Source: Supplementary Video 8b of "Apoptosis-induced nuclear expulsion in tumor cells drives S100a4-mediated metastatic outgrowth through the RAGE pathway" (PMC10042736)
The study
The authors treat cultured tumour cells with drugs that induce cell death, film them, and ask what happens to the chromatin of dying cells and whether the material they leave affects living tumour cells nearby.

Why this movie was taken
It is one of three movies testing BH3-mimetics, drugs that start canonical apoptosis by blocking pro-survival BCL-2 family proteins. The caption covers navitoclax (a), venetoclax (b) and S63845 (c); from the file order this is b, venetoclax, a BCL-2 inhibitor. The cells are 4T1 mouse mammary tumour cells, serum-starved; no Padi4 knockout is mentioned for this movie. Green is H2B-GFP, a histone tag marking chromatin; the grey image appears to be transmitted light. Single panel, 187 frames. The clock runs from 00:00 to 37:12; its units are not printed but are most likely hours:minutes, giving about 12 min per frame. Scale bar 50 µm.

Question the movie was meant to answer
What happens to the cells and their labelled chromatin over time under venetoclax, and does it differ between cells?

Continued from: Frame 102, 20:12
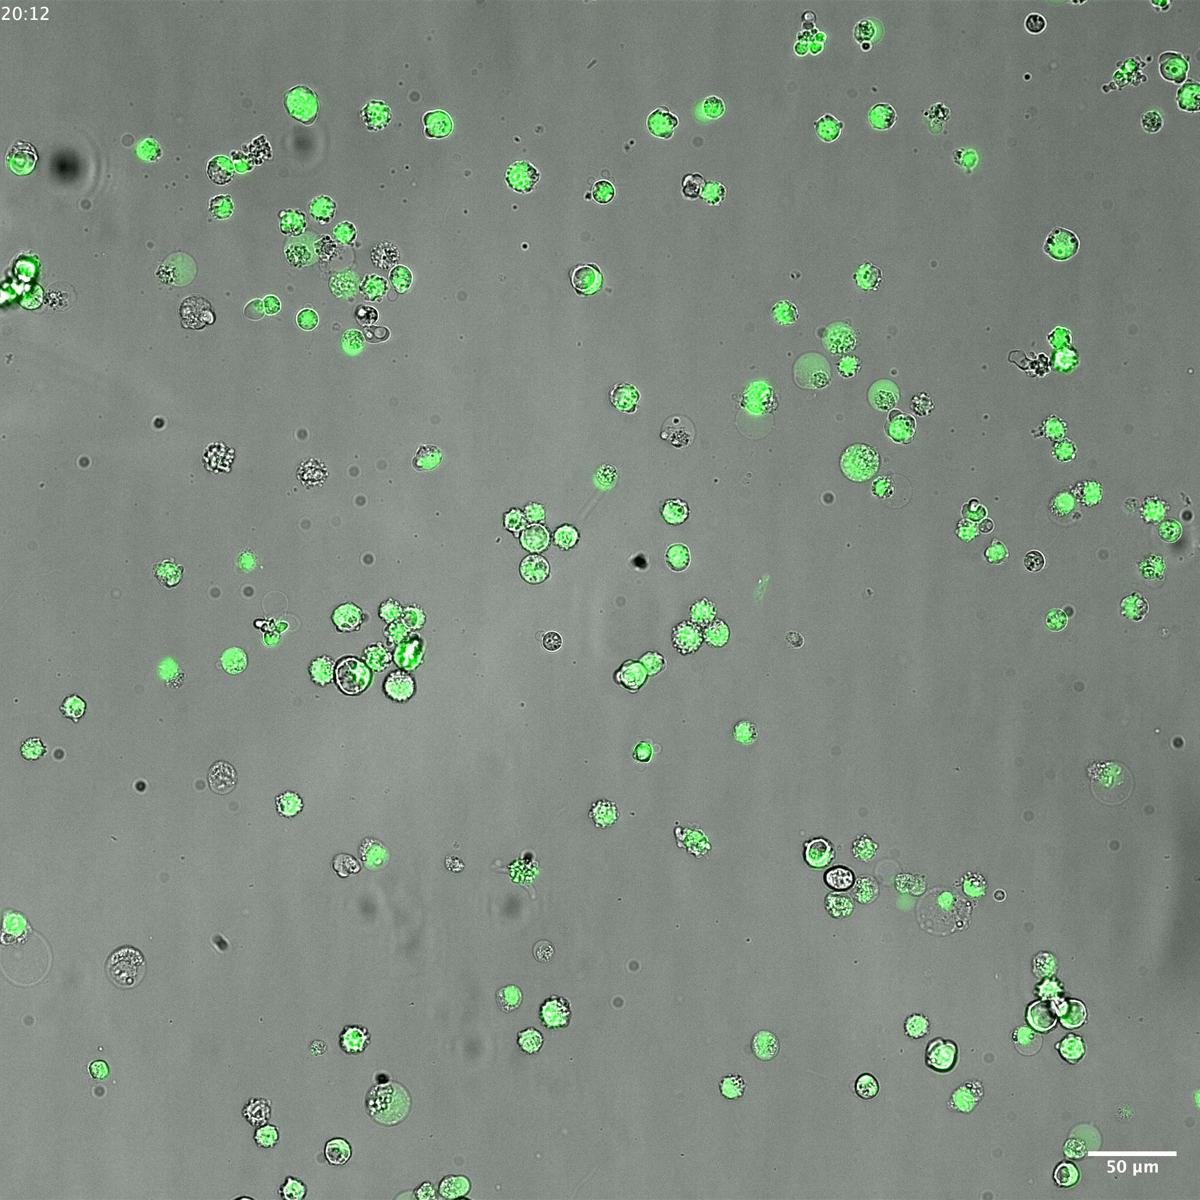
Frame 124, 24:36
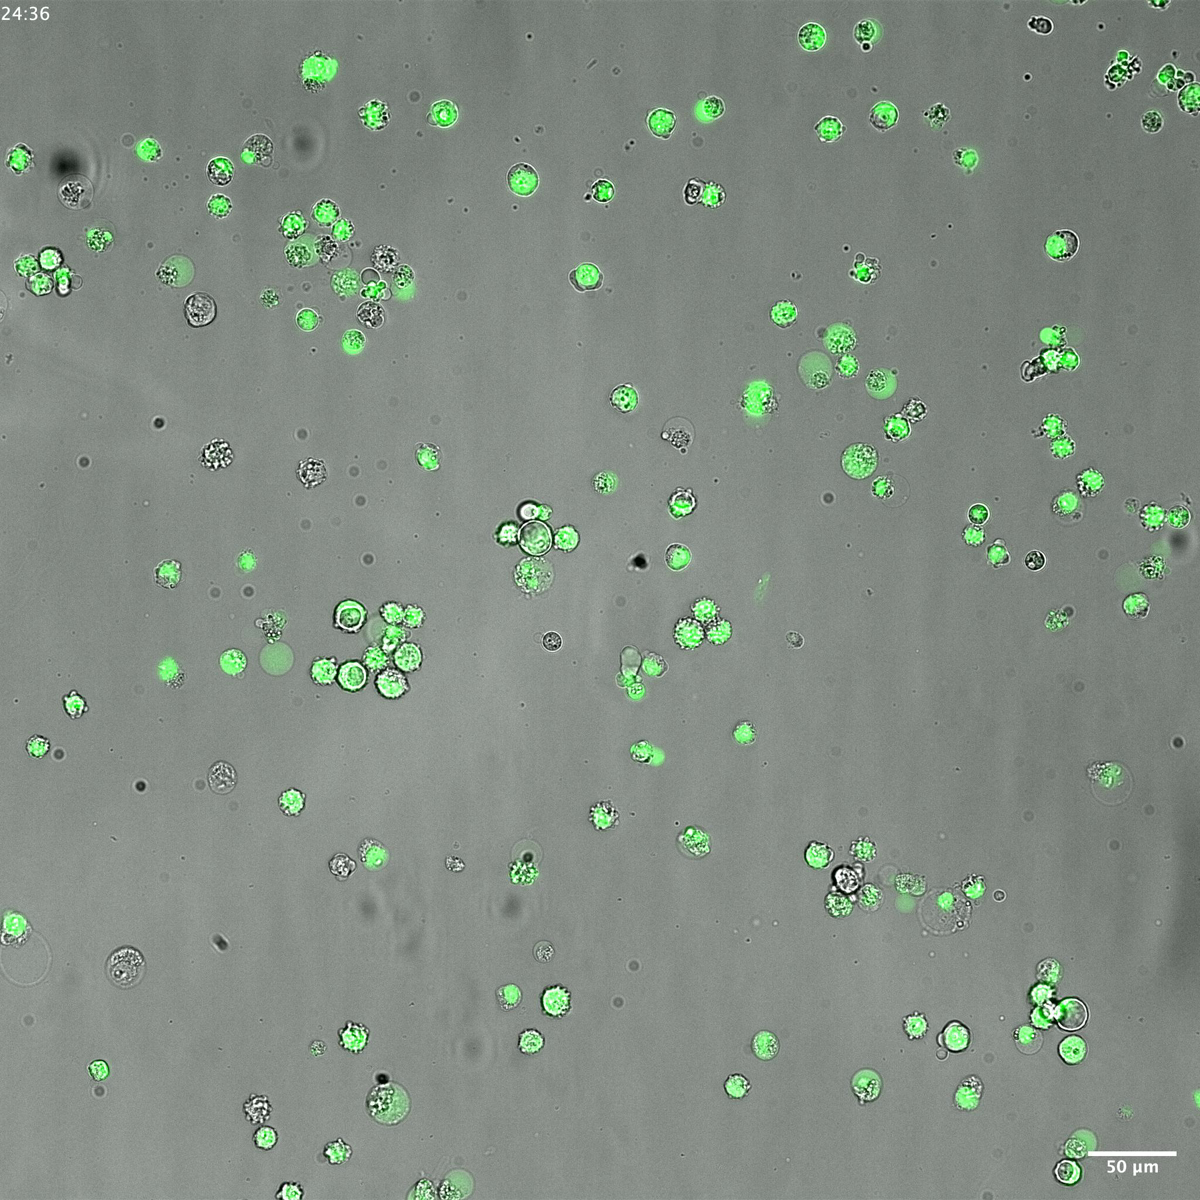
Chromatin release becomes frequent, and in one cell it can be followed as it grows. In the lobed cell left of the left-centre cluster, the compact H2B-GFP mass next to the bodies begins to swell after 22:12 and turns diffuse by 22:48, widening from about 11 to 21 µm by 24:36. The mass and its total signal grow together early on, then the signal only dilutes, so material first enters and water then expands it. Chromatin swelling drives nuclear rupture in neutrophil trap formation (PMC6138659); a similar force is possible here.

Elsewhere the step is sudden. The compact cell below centre buds at 21:36 and is flanked by diffuse balloons at 21:48. The former rosette cell near the lower right, smooth since 18:12, swells and fills with diffuse H2B-GFP between 22:36 and 22:48, so its rounding was not recovery. An oval cell at the right of the upper-left group, lobed until about 18:12, releases a cloud by 23:36. The lowest cell in the central cluster turns granular with patchy H2B-GFP from 23:48.

Near the top, the many-lobed cell has become one smooth body. Vacuoles still reverse in cells of the left-centre cluster and at the left edge, whereas the central cluster's middle cell gains one.

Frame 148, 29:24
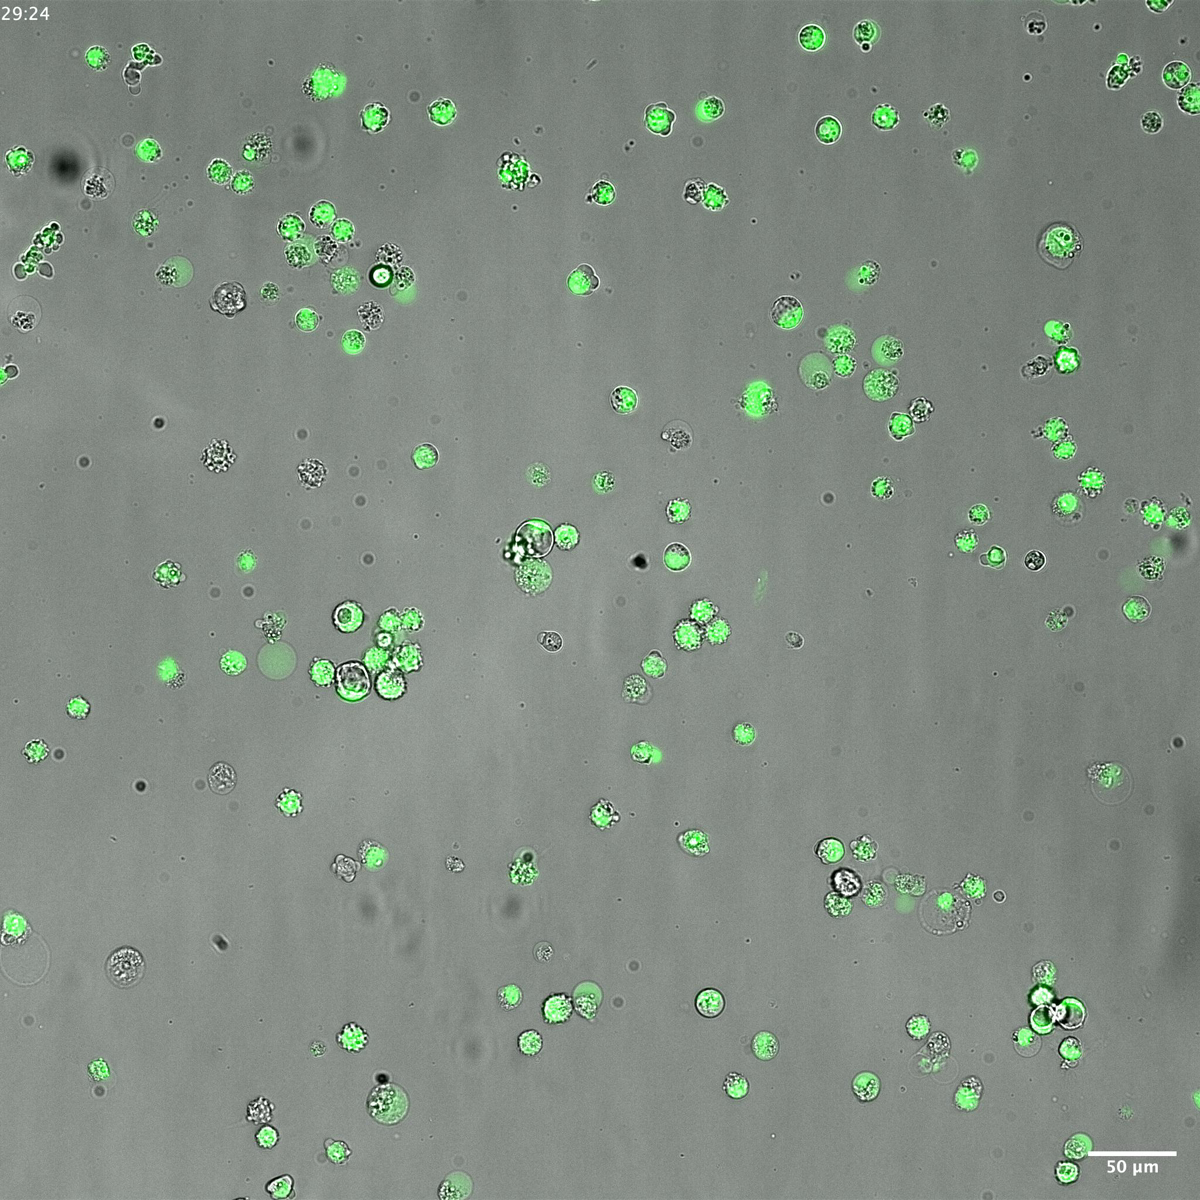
Released chromatin material can now be seen leaving a cell for good. The cell just below centre buds violently from about 24:00, then by 25:48 carries a balloon of diffuse H2B-GFP, cell and balloon together about 27 µm across. The balloon shrinks at 26:00 and collapses by 26:12, and the cell and balloon together lose more than half of their H2B-GFP within 24 minutes, leaving a dim, granular remnant. Its membrane has probably burst, freeing tagged histone or chromatin into the medium; the label cannot say whether DNA came too. Near the lower right, a bright lobed cell likewise becomes a ghost with only faint H2B-GFP patches at about 29:00.

The top cell of the central cluster behaves differently. After budding it turns granular by 25:24 and separates, and at 27:36 it inflates a balloon of diffuse H2B-GFP, which shrinks around the body over the next hour without a matching loss of signal. The sphere beside the left-centre cluster also persists, so inflation need not lead to rupture.

Contractile breakup continues in the central cluster's left cell from about 27:36, and near the top and upper left. A lobed upper-left cell rounds up and vacuolates.

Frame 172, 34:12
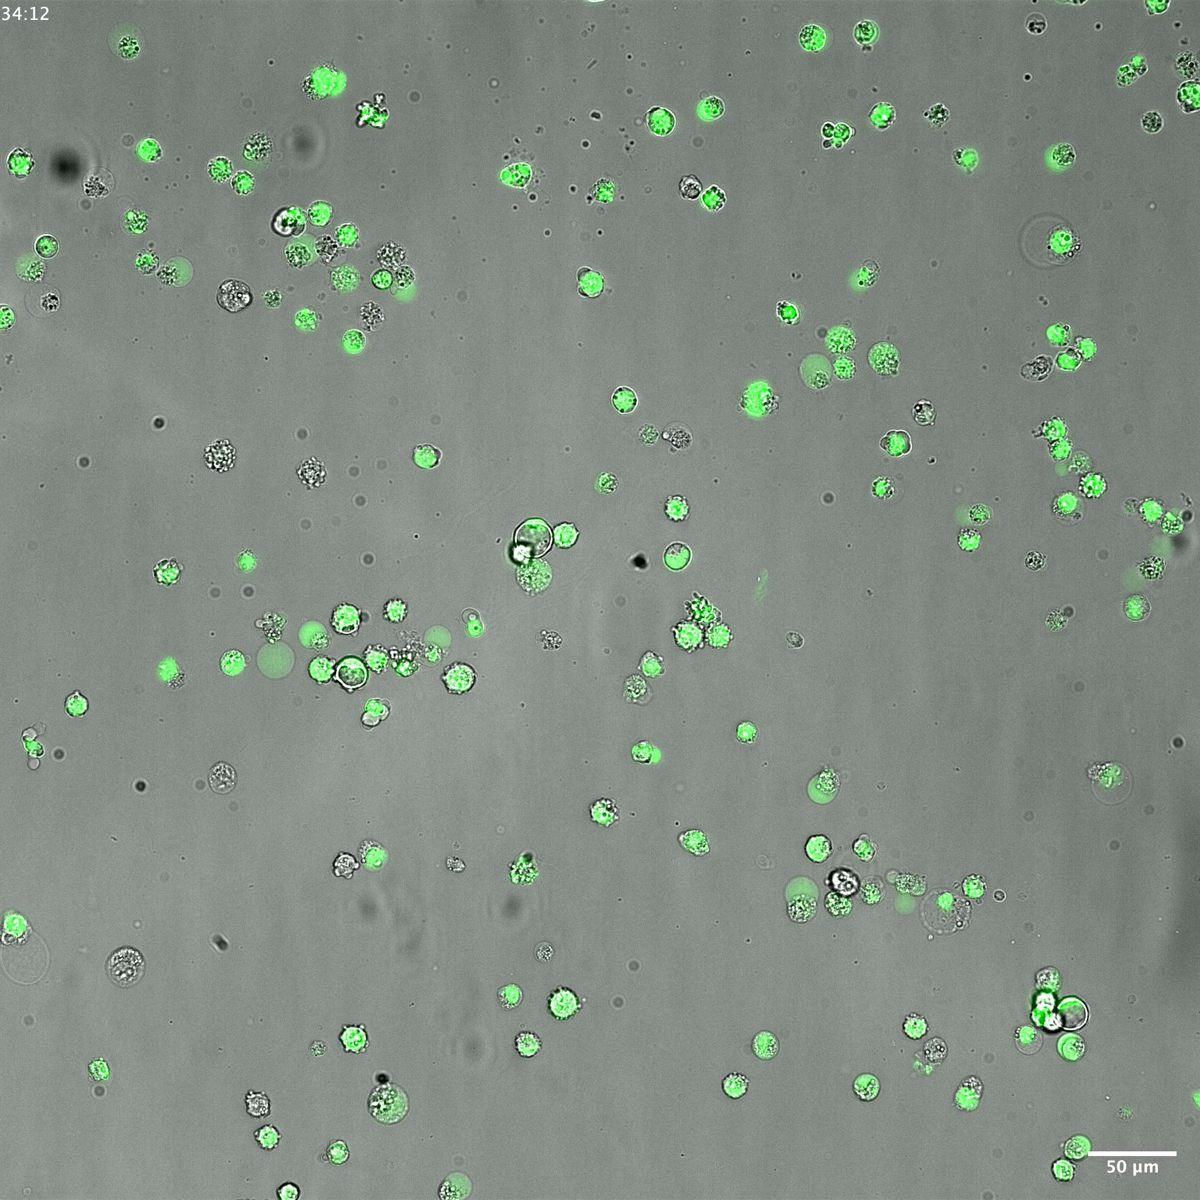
Chromatin keeps losing nuclear confinement cell by cell, and the new balloons mostly hold their contents. A smooth floating cell drifts up to the lower-right group and, between 32:00 and 32:24, becomes a granular body with a balloon of diffuse H2B-GFP. Water entry after membrane permeabilization, plus nuclear failure, fits best. Two similar balloons in the left-centre cluster, one of them formed by 30:12, both last to 34:12. A previously ballooned cell drifts far without visibly bursting. Near the top right, a large cell instead raises a clear balloon by 31:00 while its H2B-GFP stays compact, so swelling and chromatin escape remain separable. Near the top, the cell that lobed at 19:00 and then stayed smooth for about nine hours turns granular by 32:36, keeping its H2B-GFP inside.

Contractile breakup also continues: cells in the left-centre cluster fragment, and the top cell of the central trio buds by 33:24. Near the top, a many-budded cell becomes compact with small particles scattered nearby, probably shed apoptotic bodies.

The central cluster's left cell, budding since 27:36, rounds up by 34:12; earlier cells that did so went on to lyse, so its fate is open. A left-centre cell also loses its vacuole.

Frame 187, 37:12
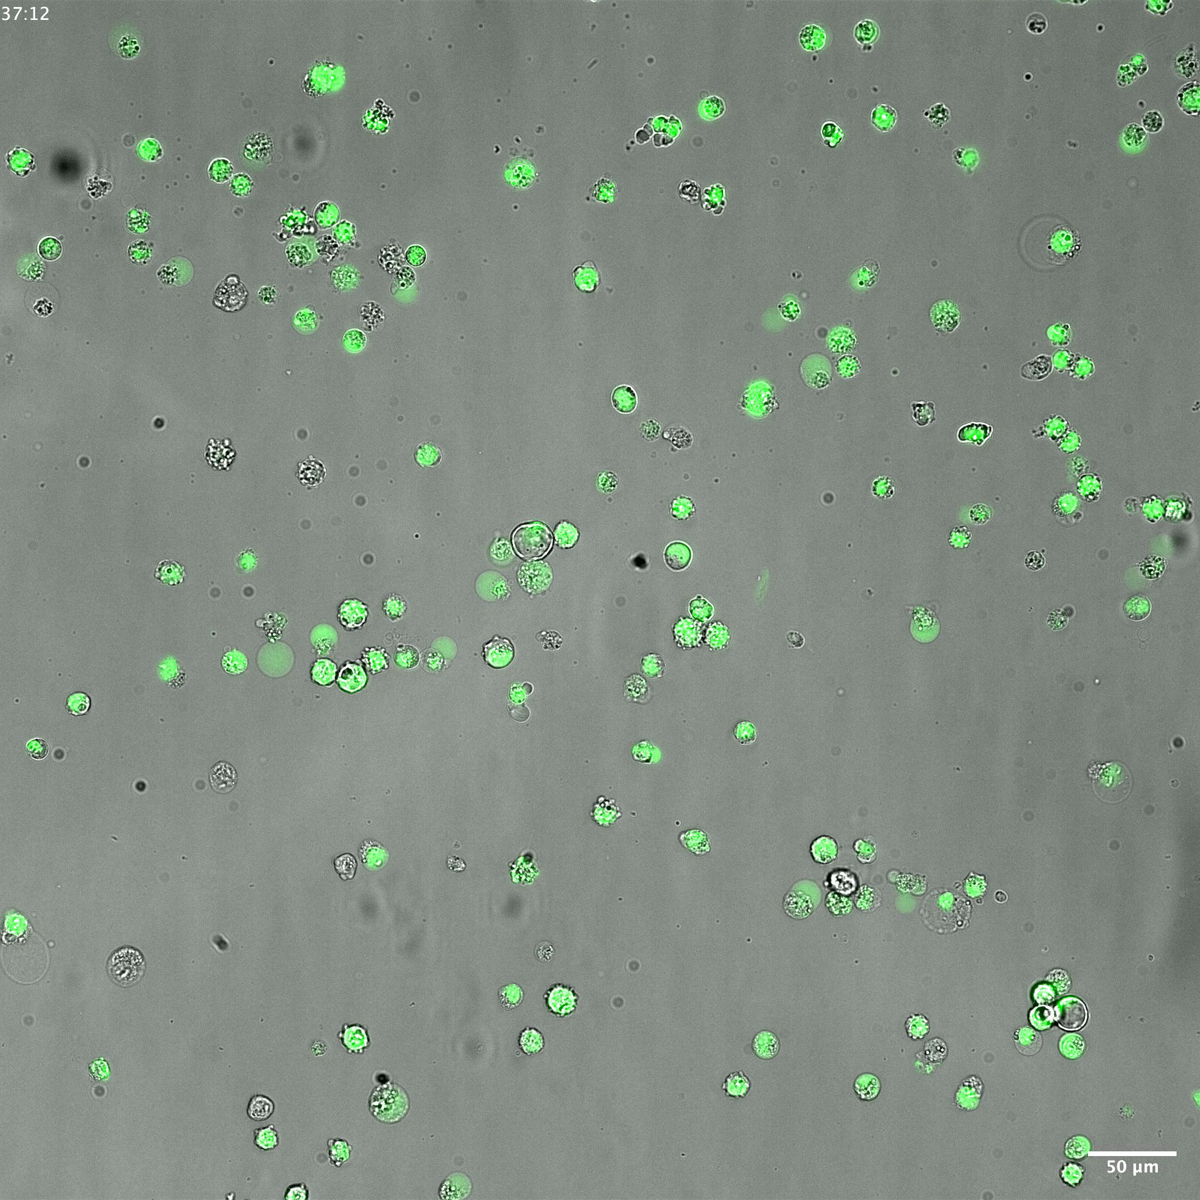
Chromatin confinement is still failing one cell at a time as the movie ends. The left cell of the central cluster, which budded from 27:36 and rounded up by 34:12, loses its refractile edge and turns pale and granular between 35:00 and 35:12, so its rounding led to membrane failure within about an hour. A small budding body from the left-centre cluster drifts toward the central group and from about 35:48 inflates a balloon of diffuse H2B-GFP, large by 36:36. A compact cell right of and above centre does the same at about 35:48. Both fit water entry with nuclear failure. Older filled balloons persist, one despite drifting far, so escape into the medium can lag behind loss of nuclear confinement by hours.

A smooth cell near the top breaks into lobes between 36:36 and 37:12, some without H2B-GFP, so contraction still begins after 36 hours. The central trio's top cell draws its buds in and remains knobbly.

Over 37 hours, cells diverged into reversible vacuolation or blebbing, and a death course of budding, rounding and abrupt swelling with or without chromatin spread. Many still hold concentrated H2B-GFP, though viability is unknown. Uneven BCL-2 dependence could explain this, but without an untreated control, starvation or detachment could contribute.

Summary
Venetoclax should free pro-death BH3 proteins from BCL-2, allowing BAX and BAK to open mitochondria and activate caspases wherever BCL-XL and MCL-1, on which most solid tumours depend (PMC6748112), cannot compensate. At 00:00 the 4T1 cells are already rounded, mostly with compact H2B-GFP chromatin; a few are ballooned and at least two already carry an H2B-GFP ball outside a granular body. Surface blebbing has spread by 01:00, when live frames begin. From about 02:36 many cells form large vacuoles that press chromatin into crescents and often disappear again. From 02:48 single cells become lobed, with H2B-GFP shared among lobes. About ten such cells could be followed: they drew their lobes in, stayed smooth for roughly one to nine hours, then abruptly turned granular, usually with H2B-GFP spreading into a swollen or external sphere. The first clear release is at 08:24 to 08:48, the next at 09:24; such diffuse patches number none at 00:00, about 6 to 7 by 16:36 to 19:00, 12 by 24:36 and 16 at 37:12, among some 120 labelled objects. Many cells keep concentrated chromatin to the end.

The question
Largely answered for shape, not for cause. Cells differ in course and timing: some bleb or vacuolate reversibly, while others go through budding, rounding and sudden membrane failure, most of these with chromatin material leaving its nuclear confinement within one or two 12-minute intervals. The frames at 08:48 show the first release; 15:24 and 15:48 show several spheres of diffuse H2B-GFP forming together; 37:12 shows filled spheres beside cells with concentrated chromatin. Loss into the medium is shown best by the cell below centre, which lost more than half its H2B-GFP between 25:48 and 26:12 as its balloon collapsed. Swelling and spread are separable, since a large cell near the top right kept compact H2B-GFP beside a clear balloon from 31:00. The sister movies with navitoclax and S63845 show the same diffuse spheres accumulating, so the outcome is not peculiar to venetoclax; but none is untreated, there is no caspase, viability or DNA marker, and cells were abnormal at 00:00.

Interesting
1. Rounding after budding looked like recovery but usually came before lysis. The corner cell lobed at 03:00, was smooth by 05:48 and released at 08:48; the cell above centre waited from 08:36 to 13:24. In other cells, caspase-3 cleavage of gasdermin E (DFNA5) turns apoptosis into ballooning secondary necrosis (PMC5216131), a possible trigger here. The order is clear, the cause a guess. A caspase reporter, a membrane-leak dye and gasdermin E or Padi4 loss would test it.

2. Vacuoles do reverse: the giant central compartment is gone at 19:12, leaving a knobbly cell with concentrated chromatin. This could be volume regulation or endosomal swelling in cells not yet committed. Fluid-phase dextran and endosome and ER markers would test it.

3. Released material is kept for very different times. The corner cell's total H2B-GFP is unchanged at release, then falls by about two-thirds over nine hours; the upper-left sphere lasts from 15:24 to the end at roughly half strength; the balloon below centre empties in 24 minutes. An intact membrane, or a gel of decondensed chromatin, could explain slow loss. Size-graded dextrans, a DNA dye and nuclease treatment would tell these apart.

